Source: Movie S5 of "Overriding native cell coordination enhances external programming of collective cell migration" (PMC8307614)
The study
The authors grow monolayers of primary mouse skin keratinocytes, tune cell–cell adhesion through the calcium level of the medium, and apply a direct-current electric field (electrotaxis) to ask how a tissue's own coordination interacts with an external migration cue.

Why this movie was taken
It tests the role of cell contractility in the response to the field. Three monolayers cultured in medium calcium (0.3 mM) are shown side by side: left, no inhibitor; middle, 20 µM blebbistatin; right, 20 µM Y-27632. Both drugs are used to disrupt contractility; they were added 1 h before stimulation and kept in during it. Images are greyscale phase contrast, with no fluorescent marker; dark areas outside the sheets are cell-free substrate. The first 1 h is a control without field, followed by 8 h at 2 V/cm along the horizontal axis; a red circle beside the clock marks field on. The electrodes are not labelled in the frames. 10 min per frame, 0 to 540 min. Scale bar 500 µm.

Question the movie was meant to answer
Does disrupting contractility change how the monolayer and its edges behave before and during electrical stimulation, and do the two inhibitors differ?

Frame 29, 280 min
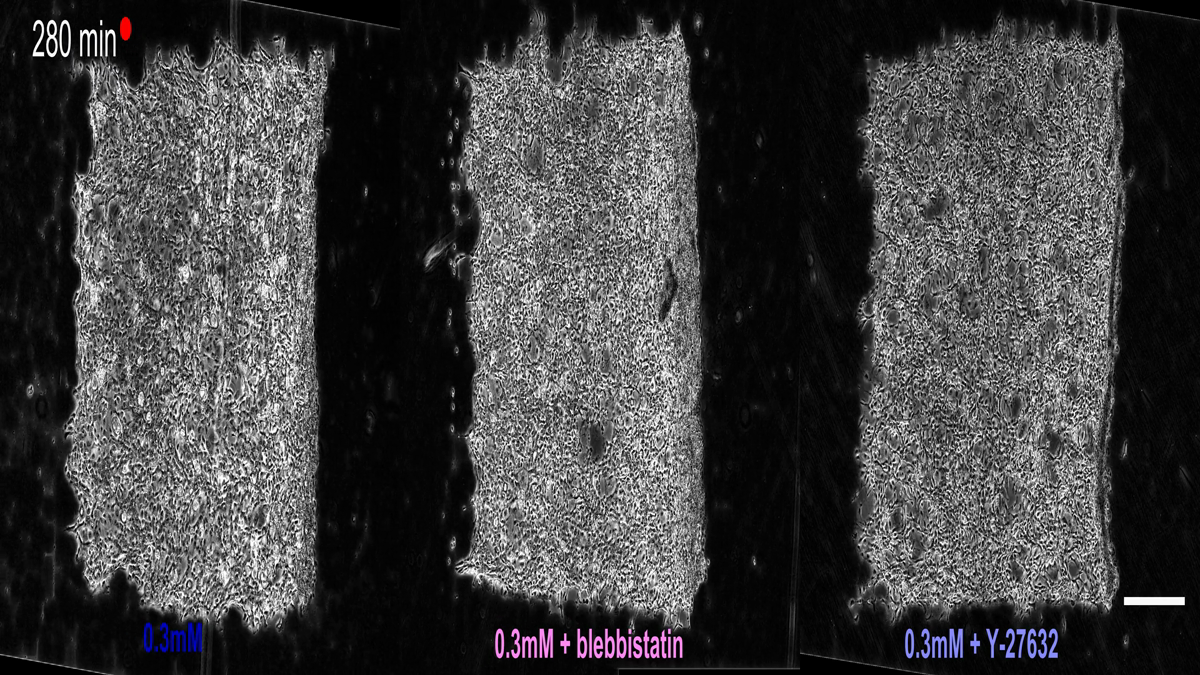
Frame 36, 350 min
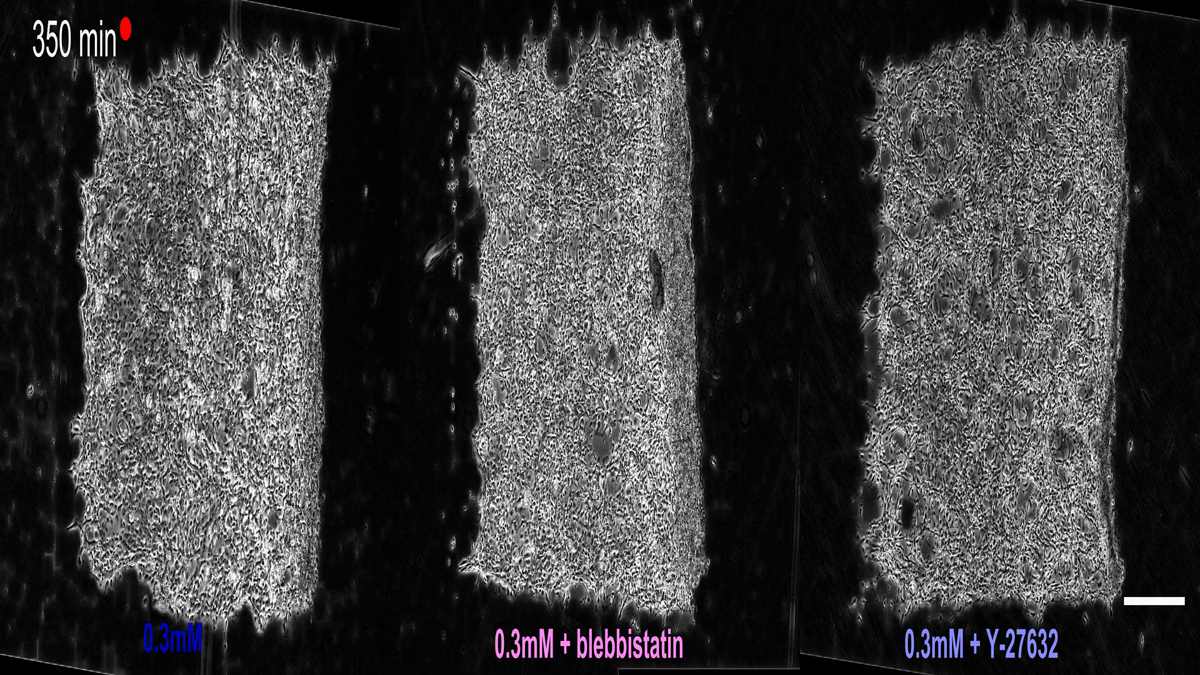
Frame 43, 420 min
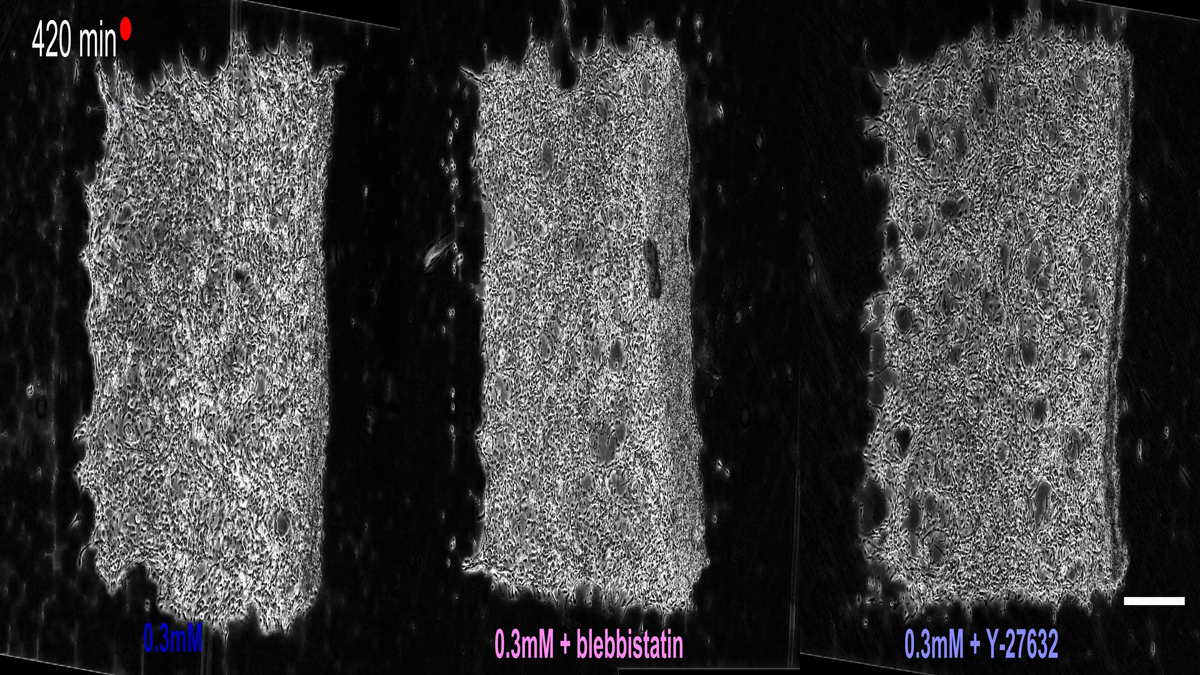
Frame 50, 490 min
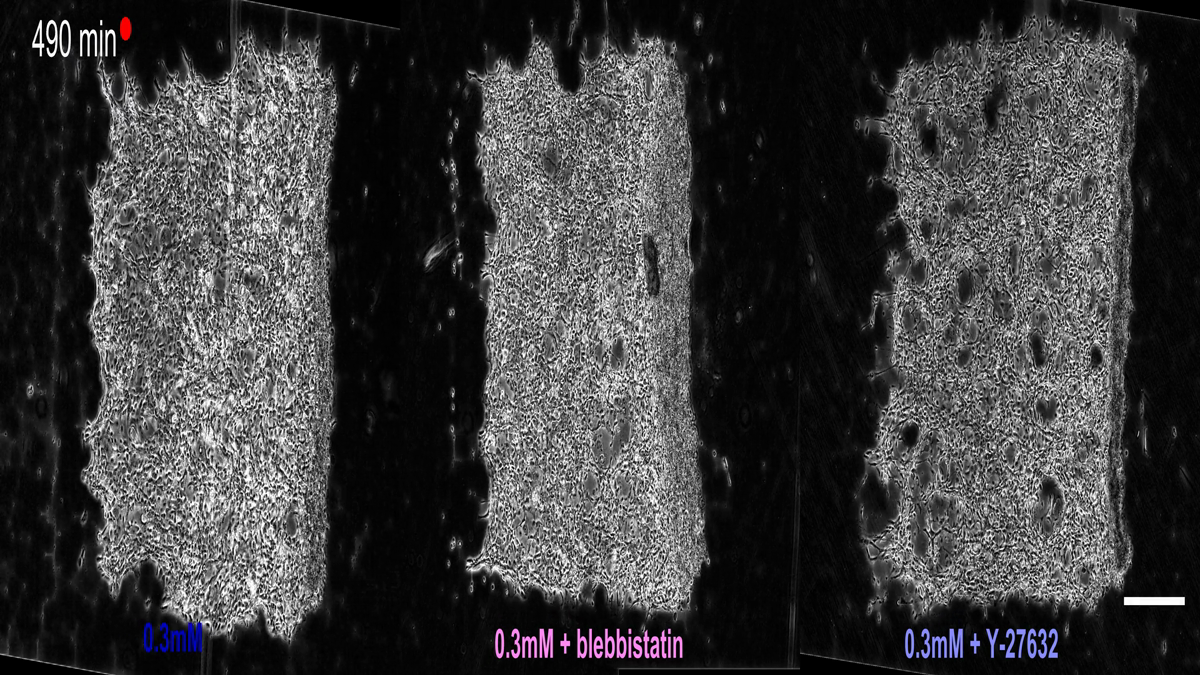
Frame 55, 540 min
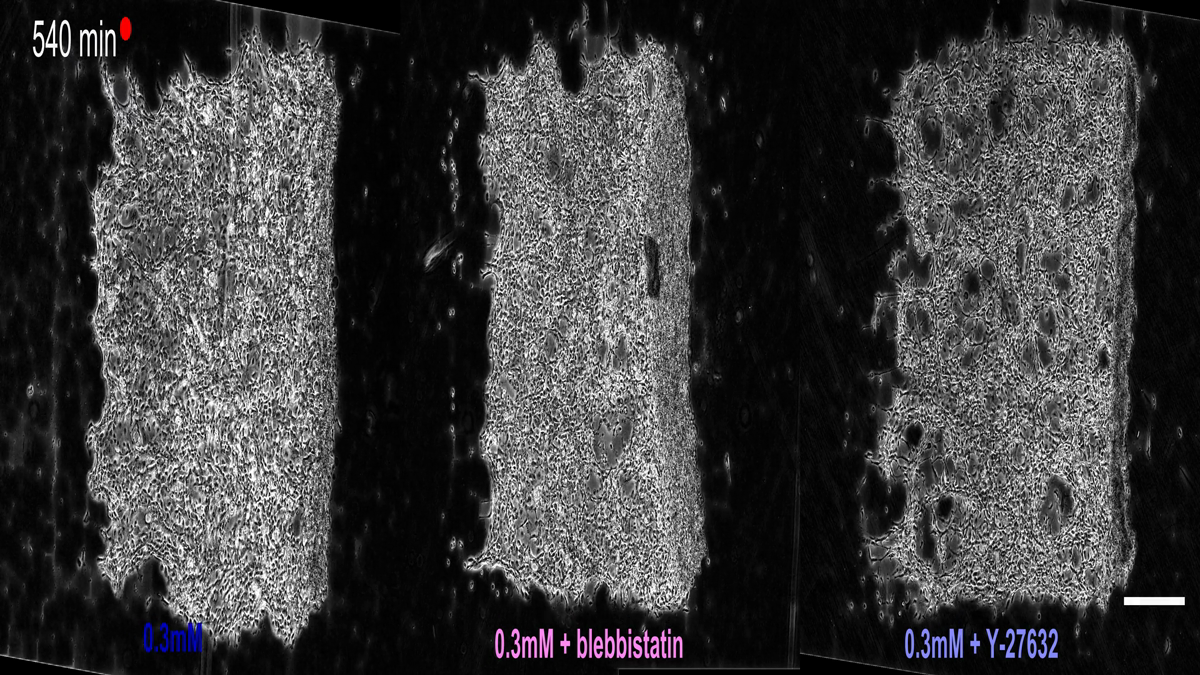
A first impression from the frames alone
ROCK-inhibited tissue keeps flowing while holes open and partly reseal. Seen: grey patches multiply, some darken to bright-rimmed holes from about 350 min, a rear cavity widens with strands around it, and other holes shrink or turn grey. The untreated sheet, whose rear is also stretched, does not open this way. Holes also appear well forward of the rear, where the tissue should be compressed, so rear stretching alone does not explain them. Inference: weakened junctional tension, local cell loss or local flow divergence may seed holes, and flat crawling cells may cover them without a contractile purse string.

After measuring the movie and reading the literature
Drugged skin sheet opens flickering holes while migrating
In the one skin-cell sheet filmed with the drug Y-27632 under an electric field, thin patches multiply and some open into bare holes that are then partly covered again, while two untreated sheets that stretched about as much stayed nearly hole-free; whether the drug itself is the cause is untested.

Two needed tests cannot be run: a Y-27632 sheet without field, and a second Y-27632 sheet. Everything about cause below is therefore inference from one sheet.

What is seen is solid. In the Y-27632 sheet, smooth grey patches in the deep interior rise from about 3 to 23, and near-background holes from 0 to about 6. Three untreated sheets at the same calcium (two with field, one without) and one blebbistatin sheet stay below 1 hole on average. Three holes chosen by eye fall to near background and brighten again, for example 58.7, 15.0, 35.4, usually to smooth grey rather than normal small-cell texture. In the higher-resolution untreated Movie S3, smooth grey areas are very large flat cells with nuclei, so re-covering by flat cells is likely but unlabelled.

The first reading needs three corrections. Brief openings begin forward of the rear at frames 16-23, before the sustained ones at about 33-36. A rear cavity with strands also opens in an untreated sheet. And the forward interior is stretched rather than compressed up to about x=272, which covers 24 of 25 dark episodes; one lies in the compressed front band.

Stretch alone does not explain the holes: extension is about 17.5% in Y-27632 against 16.6% and 20.4% in untreated sheets. Patch sites were already thin at frame 21 but not at frame 7, so thinning develops during the run and precedes opening.

Movie S7 is the best comparison. At the same calcium, a P-cadherin-blocking antibody yields about 7 interior holes. That makes weakened coupling a plausible route. The evidence is mixed, however: the same antibody at 1.0 and 0.05 mM calcium does not open comparable holes, E-cadherin block gives gaps without many smooth patches, and low calcium gives small steady gaps. Blebbistatin does not reproduce the holes, but its sheet stretched only about 9%, so the two drugs are not fairly compared.

The strongest rival is that this sheet was different: 4 piled-up clusters at the start against 45-77 in untreated sheets, although the blebbistatin sheet also had 4. Death seeding is untested.

The paper uses the movie for leading-edge displacement only and says Y-27632 had little effect; holes do not appear in the passages and captions searched. Transient healing holes and sheet rupture are known elsewhere. This is a new case of a known kind. A field-off Y-27632 sheet and inspection of the paper's ten replicates would settle whether it is the drug.

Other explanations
(a) Property of this one sheet (thinner, less piled-up), about 30%. For: 4 bright clusters at f1 against 45, 77 and 61 in three untreated 0.3 mM sheets. Against: blebbistatin also has 4 and does not open comparably. Could itself be an effect of drug pretreatment.
(b) Cell death or extrusion seeds holes, about 12%. Not testable in S5. In untreated S3, EthD-1 signal builds up at the leading edge rather than at interior grey patches, but that is without the drug.
(c) Rear stretching alone, about 5%: not sufficient, because two untreated sheets extend as much.
(d) Artefact or defocus, about 3%: holes are local, reach near background, move with tissue and are absent from adjacent panels.
(e) Slow drug effect needing no field: cannot be separated, since time and field run together; may coexist with any of the above.

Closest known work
Nearest: PMC8307614 (opened, source). Movie S7 0.3 mM + PCD-1 has large interior holes under the field; cause there is a P-cadherin antibody. What is left as new: progressive interior thinning, opening and partial re-covering in one ROCK-inhibitor-treated sheet.
PMC13469578 (opened, keyword passages): simulated holes in monolayers that can be transient and heal, citing MDCK experiments on soft substrates. Same: holes open and heal in a moving sheet. Differs: model, low friction, no field or ROCK inhibitor.
PMC11525174 (opened, keyword passages): suspended MDCK sheets rupture under stretch or raised contractility; blebbistatin prevents the contractility-driven rupture. Differs: substrate-attached, inhibitor-treated sheet here.
PMC3053312 (opened; no match for ROCK or Y-27632; abstract used): wounds close by crawling without purse strings; wounds are imposed.
PMC12527913, PMC13404738 (abstracts only): crawling versus purse-string closure; gap closure modulated by Rho kinase inhibition; preformed gaps.

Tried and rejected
Rear stretching as sufficient cause: rejected (matched extension in 2 untreated sheets). Premise that forward holes lie in compressed tissue: wrong for 24 of 25 episodes, right for 1. Planted shift of 0.4/1.3 px recovered as 0.36/1.20, about 8-10% low. Whole-sheet counts were contaminated by edge notches, so repeated >30 px inside. Per-hole divergence before opening, the first reader's proposed test, was not run: the 32-px window exceeds the holes and patches lack texture. Dark-episode tracks are too threshold-sensitive for a closure rate.

